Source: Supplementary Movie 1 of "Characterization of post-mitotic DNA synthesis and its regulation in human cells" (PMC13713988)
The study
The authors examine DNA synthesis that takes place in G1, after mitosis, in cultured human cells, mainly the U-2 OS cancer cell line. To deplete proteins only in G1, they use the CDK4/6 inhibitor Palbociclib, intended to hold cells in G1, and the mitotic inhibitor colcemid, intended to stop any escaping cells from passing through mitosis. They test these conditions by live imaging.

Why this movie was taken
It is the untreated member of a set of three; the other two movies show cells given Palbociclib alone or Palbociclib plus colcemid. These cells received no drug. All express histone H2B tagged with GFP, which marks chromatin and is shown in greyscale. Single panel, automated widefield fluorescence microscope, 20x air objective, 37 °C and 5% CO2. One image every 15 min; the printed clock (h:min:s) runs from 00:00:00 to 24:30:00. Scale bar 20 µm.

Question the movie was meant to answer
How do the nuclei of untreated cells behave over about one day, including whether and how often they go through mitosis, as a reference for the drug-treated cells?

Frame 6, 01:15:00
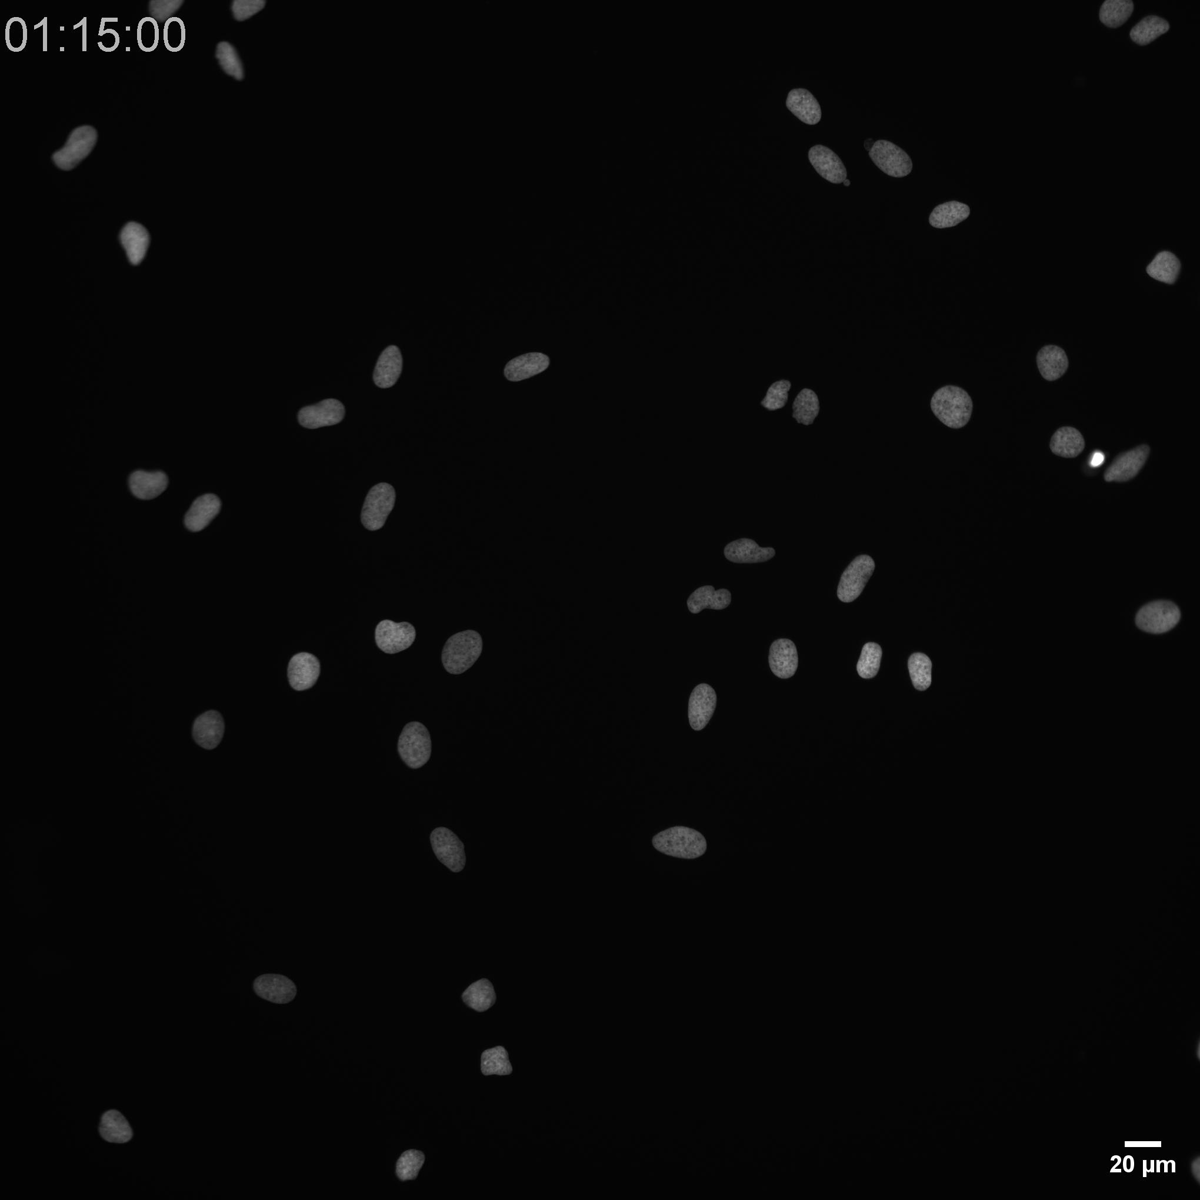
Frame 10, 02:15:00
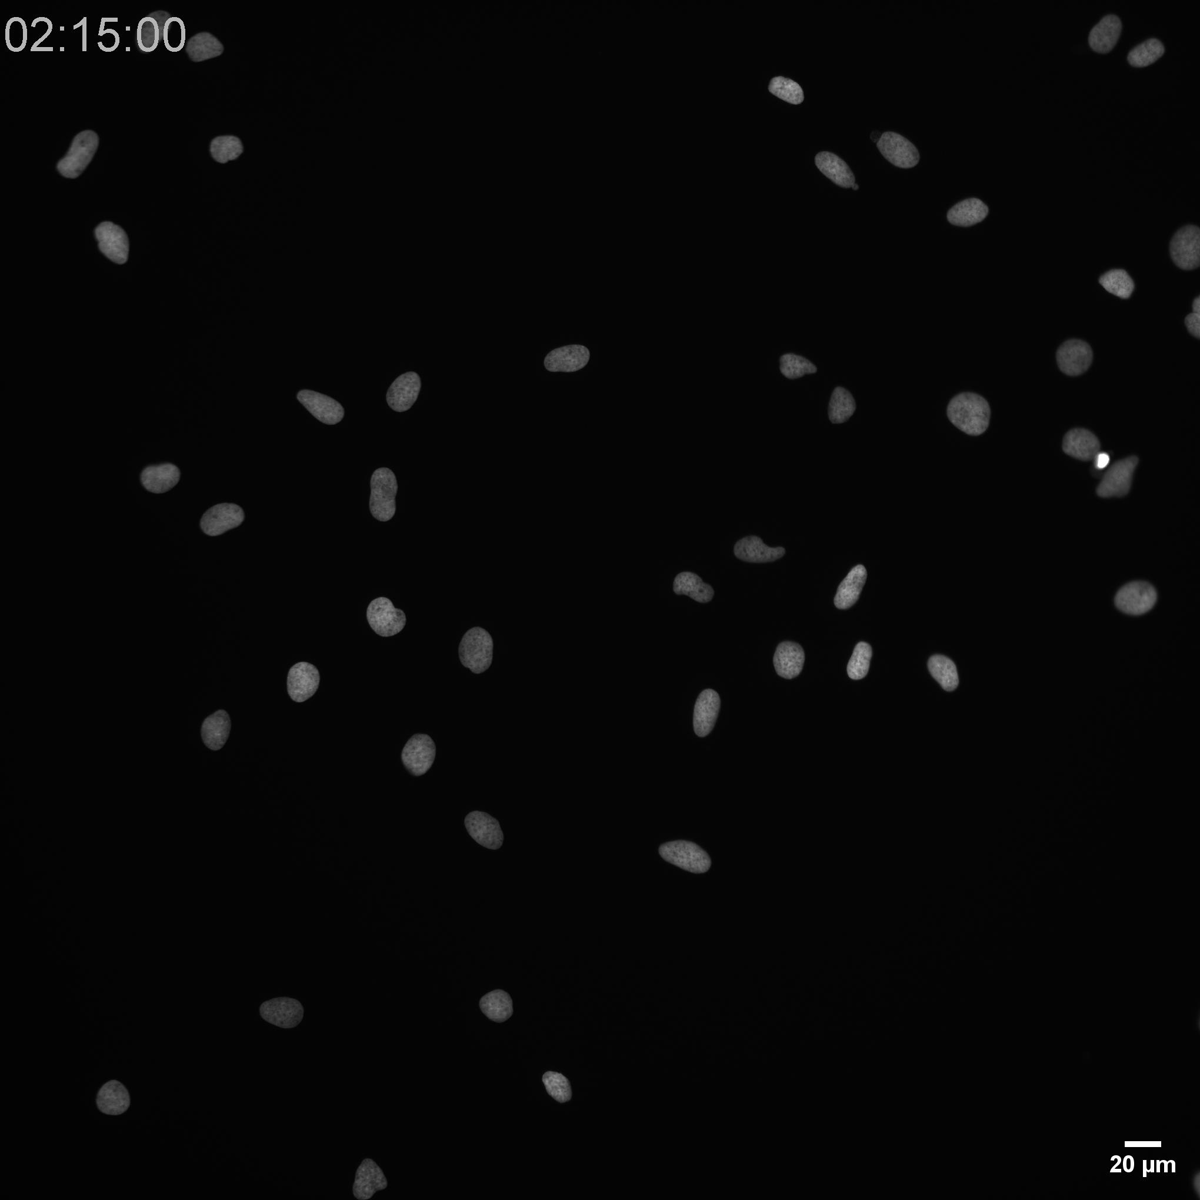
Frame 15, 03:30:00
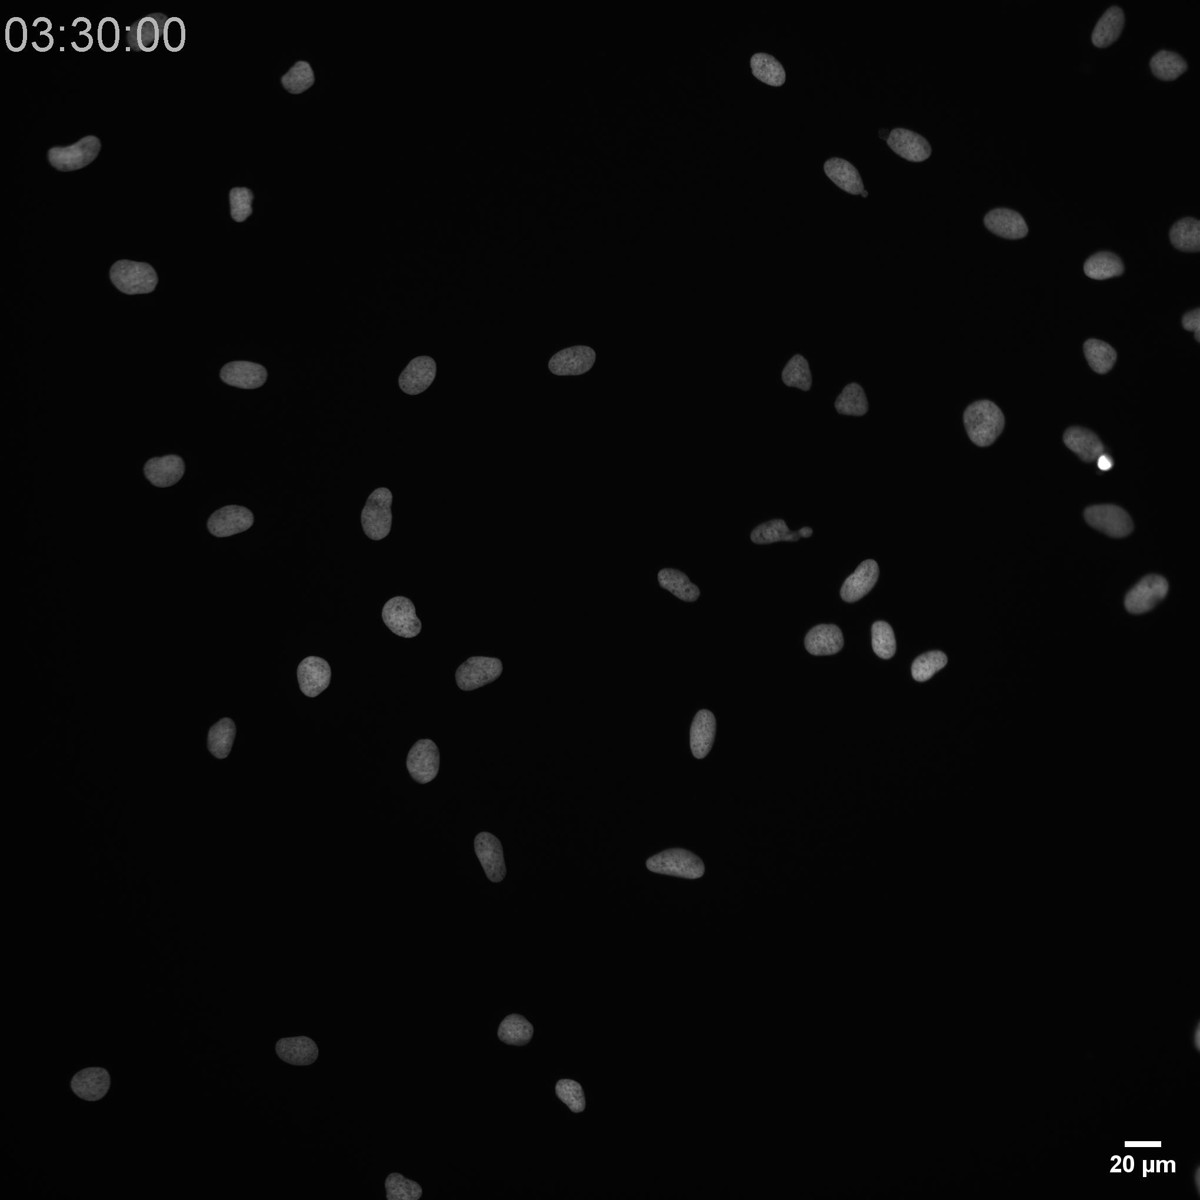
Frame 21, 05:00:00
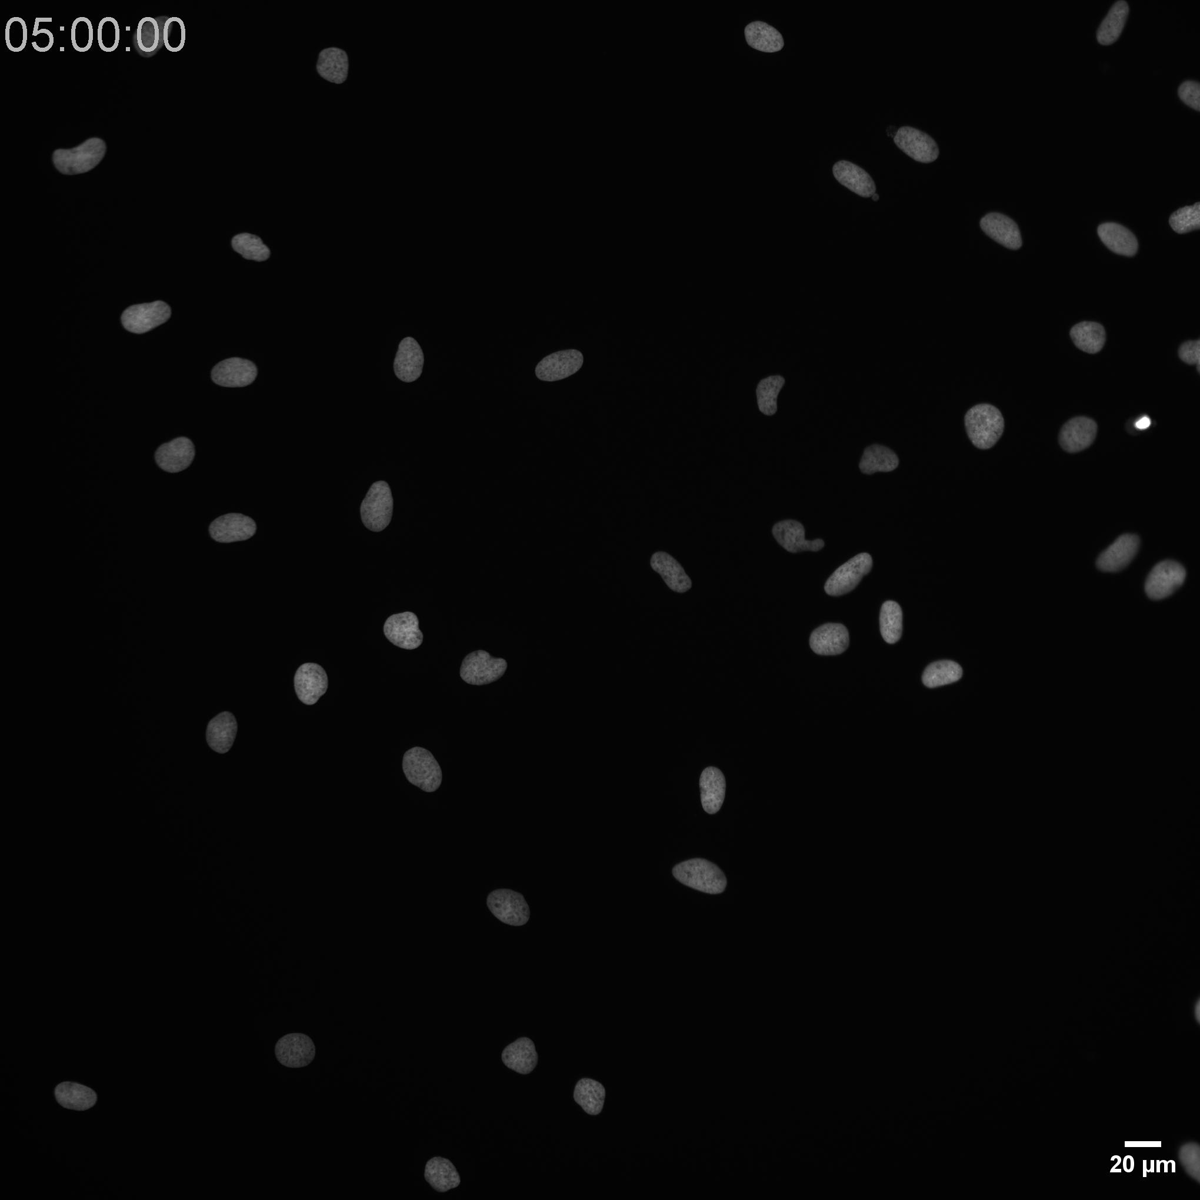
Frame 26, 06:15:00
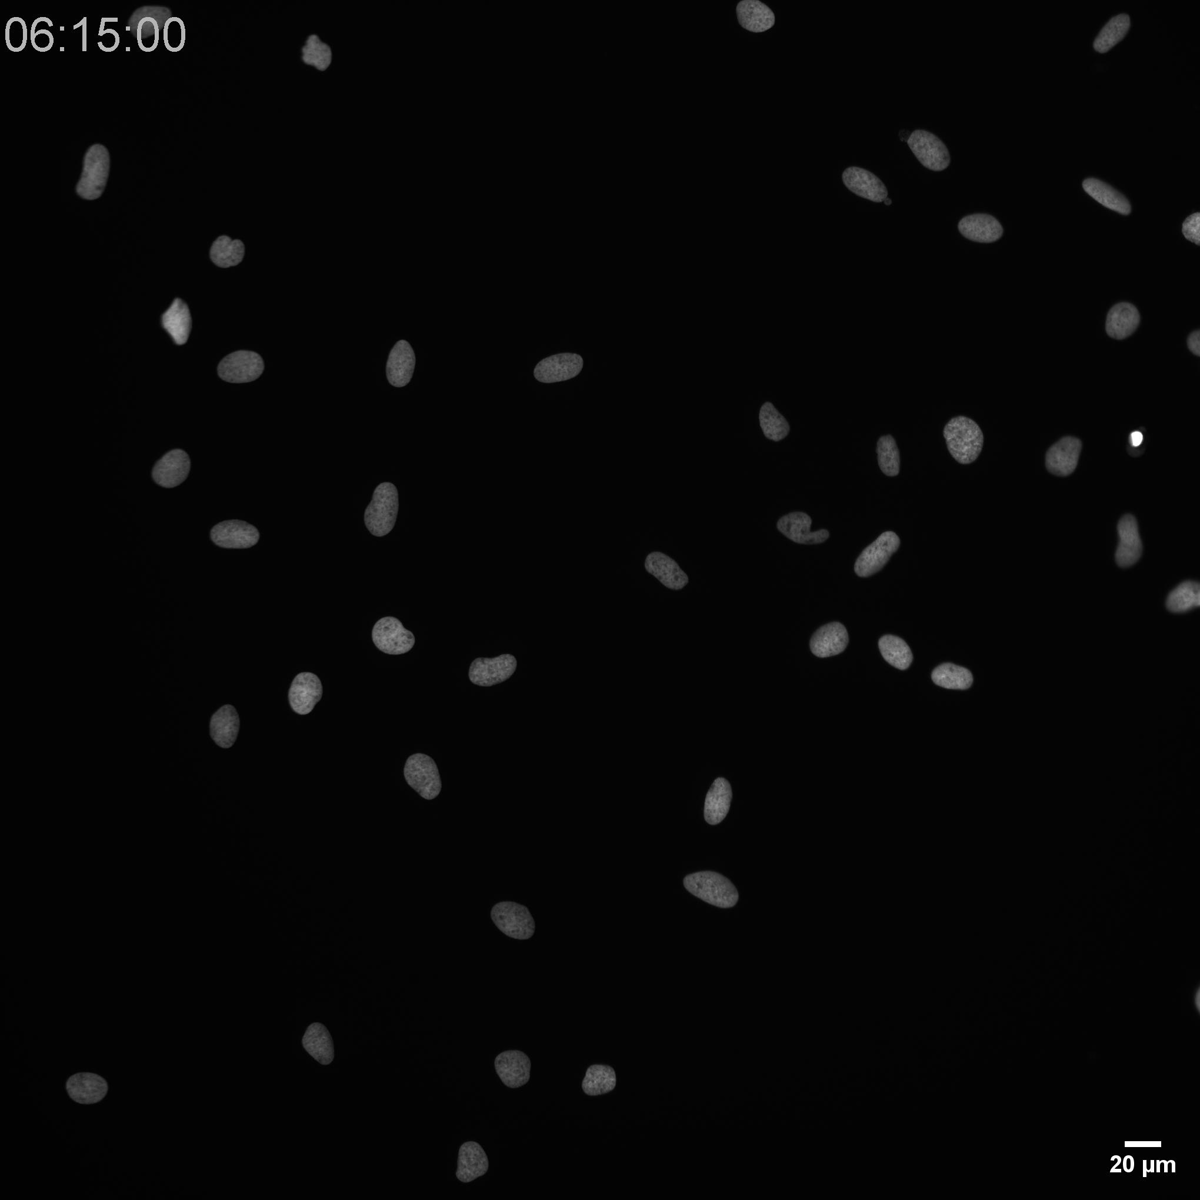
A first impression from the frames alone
Both daughters of the first division stay undivided and look small for over 24 h. The two nuclei born at about 00:15 can be followed through the close-ups to 24:30. Neither condenses or divides. This gives two right-censored intermitotic times of more than 24 h, which the summary's 'cycle length is unmeasured' misses. Both also look small and dim at the end. The daughters of the 07:15 division, about seven hours younger, look larger beside them. A cycle slightly over a day would be ordinary for U-2 OS, but two small sisters together suggest a shared long G1 or quiescent state. The mother may have passed on damage, p21 or the memory of a long mitosis; she was already in mitosis when the movie began, so its length is unknown. Such a spontaneous G1-like subset would matter in an untreated reference for G1 experiments.

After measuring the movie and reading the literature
Two sister cells undivided for a day: ordinary
Two sister nuclei born at the start of the movie stay undivided for just over 24 hours, but so do 10 of the 34 other nuclei whose fate could be followed, and nothing in the movie shows whether the sisters are resting, damaged or simply slow.

What cannot be tested comes first. These nuclei carry only H2B-GFP, and the movie stops 24.25 hours after their birth. Whether they sit in G1, carry damage or p21, or inherited the memory of a slow mitosis cannot be decided; nor can sister correlation, since this is the only birth followed for a day.

What is seen is sound. The mother is condensed in frame 1 and divides in frame 2. Both daughters are followed without gaps or swaps to 24:30, and neither divides.

'Small and dim' is half right. Their signal was low from birth (43k against a median of 59k in 25 newborns), so dimness is inherited. In area they began in the lower half and were smaller than all three age-matched nuclei at 14-16 hours. They end at 920 and 934 px, below the 07:15 daughters and just below the smallest of 18 mothers before division, at 938. They also gained signal more slowly over the first 16 hours than the 07:15 pair. These measurements favour some delay. Yet they kept growing, and they end mid-field among many younger nuclei.

Is a day without division unusual here? Of 40 interphase nuclei in frame 1, 24 are scored as dividing, 10 stay undivided and 6 are lost. So 10 of 34 with known fate, already of some age at the start, do the same. One apparent newborn pair near the bottom also stays undivided, and another apparent young pair divides at about 21-23.5 hours. The authors plot about 80% of untreated cells re-entering G1 in 24 hours. If 20-30% of cells exceed a day and sisters are moderately correlated, roughly 12-20% of pairs would do so together (illustrative arithmetic).

The proposed H2B test has no power: undivided nuclei also brighten 1.5-1.7-fold in the two drug movies, though some of those cells are not in G1. A lasting quiescent subset is unlikely, as 99.42% of untreated G1 cells took up BrdU over 48 hours; that does not exclude a one-day delay.

The nearest paper opened shows wide variation and correlated sister timing in U2OS, with few p21- or p27-positive cells. Twin arrest through inherited p21 is published for non-transformed cells. Nothing new remains beyond one censored pair.

My inference, at about 75%, is ordinary cycles slightly over a day; a shared G1 delay is the main rival, about 17%. The observation stands; the suggested causes are not supported.

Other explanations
1) Shared long G1 or temporary quiescence inherited through p21 or damage: about 17%. For: both sisters, small at 14-16 h, slower early signal rise; twin arrest is published in non-transformed cells. Against: continued growth; no significant number of p21/p27-positive cells in published U2OS; 99.42% of untreated G1 cells are BrdU-positive after 48 h of label (Supplementary Fig. 4j), which argues against a lasting quiescent subset but not against a delay of about a day, as label could come from the mother's S phase. Untested: EdU, p21, CDK2, PCNA or FUCCI in these cells.
2) Memory of a long mother mitosis: about 2%; cannot be tested, the mother is already condensed in frame 1.
3) Missegregation: about 3%. For: one daughter reforms with a lobe at frames 3-9. Against: equal sister signals, 43.0k/43.2k; a small error would be missed.
4) Track swap or missed mitosis: about 2%.
5) Imaging stress: about 1%; 24 nuclei divide in the same field.

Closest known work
NEAREST: PMC6423720 (opened): U2OS with PCNA reporter, 130 cells; G1 and G2 vary widely, sister durations are correlated, few p21/p27-positive cells. Same line and behaviour; it has phase markers, this movie has not.
PMC5364389 (opened): in non-transformed cells both daughters arrest in 10 of 64 divisions (16%); sister G1 lengths R=0.53; inherited p21. This is the first reader's mechanism, untested here.
PMC7018508 (opened): sister and cousin cycle lengths correlate in neuroblastoma through inherited size and speed; warns of censoring bias.
PMC8703172 (not opened, opening of abstract): spontaneous G0 in prostate cancer cells.
LEFT AS NEW: nothing beyond one more censored pair.

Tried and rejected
Integrated H2B-GFP as a measure of DNA replication, the first reader's test: dropped. Undivided tracks also gain 1.66x (n=31, range 1.20-2.03) in Palbociclib and 1.52x (n=38, range 1.00-1.93) with colcemid. This control is imperfect: tracks were not phase-typed, and some treated cells are not in G1 (83.2% G1 after 72 h Palbociclib, 4g; a large 4N group with colcemid, 4a). So the signal is uninformative, not proof of arrest or cycling. Nuclear size against the drug movies was also weak: the median treated nucleus is larger (1418 and 1886 px against ~1090 by fixed threshold), but 14-19% are smaller, fragments included. Fixed-threshold areas make dim nuclei look small, so half-maximum areas were used. Bright-object detection merged debris; track 15's apparent halving is debris separating. A check stopped on an error; rerun in a check. Sister correlation could not be tested: one birth with 24 h follow-up.

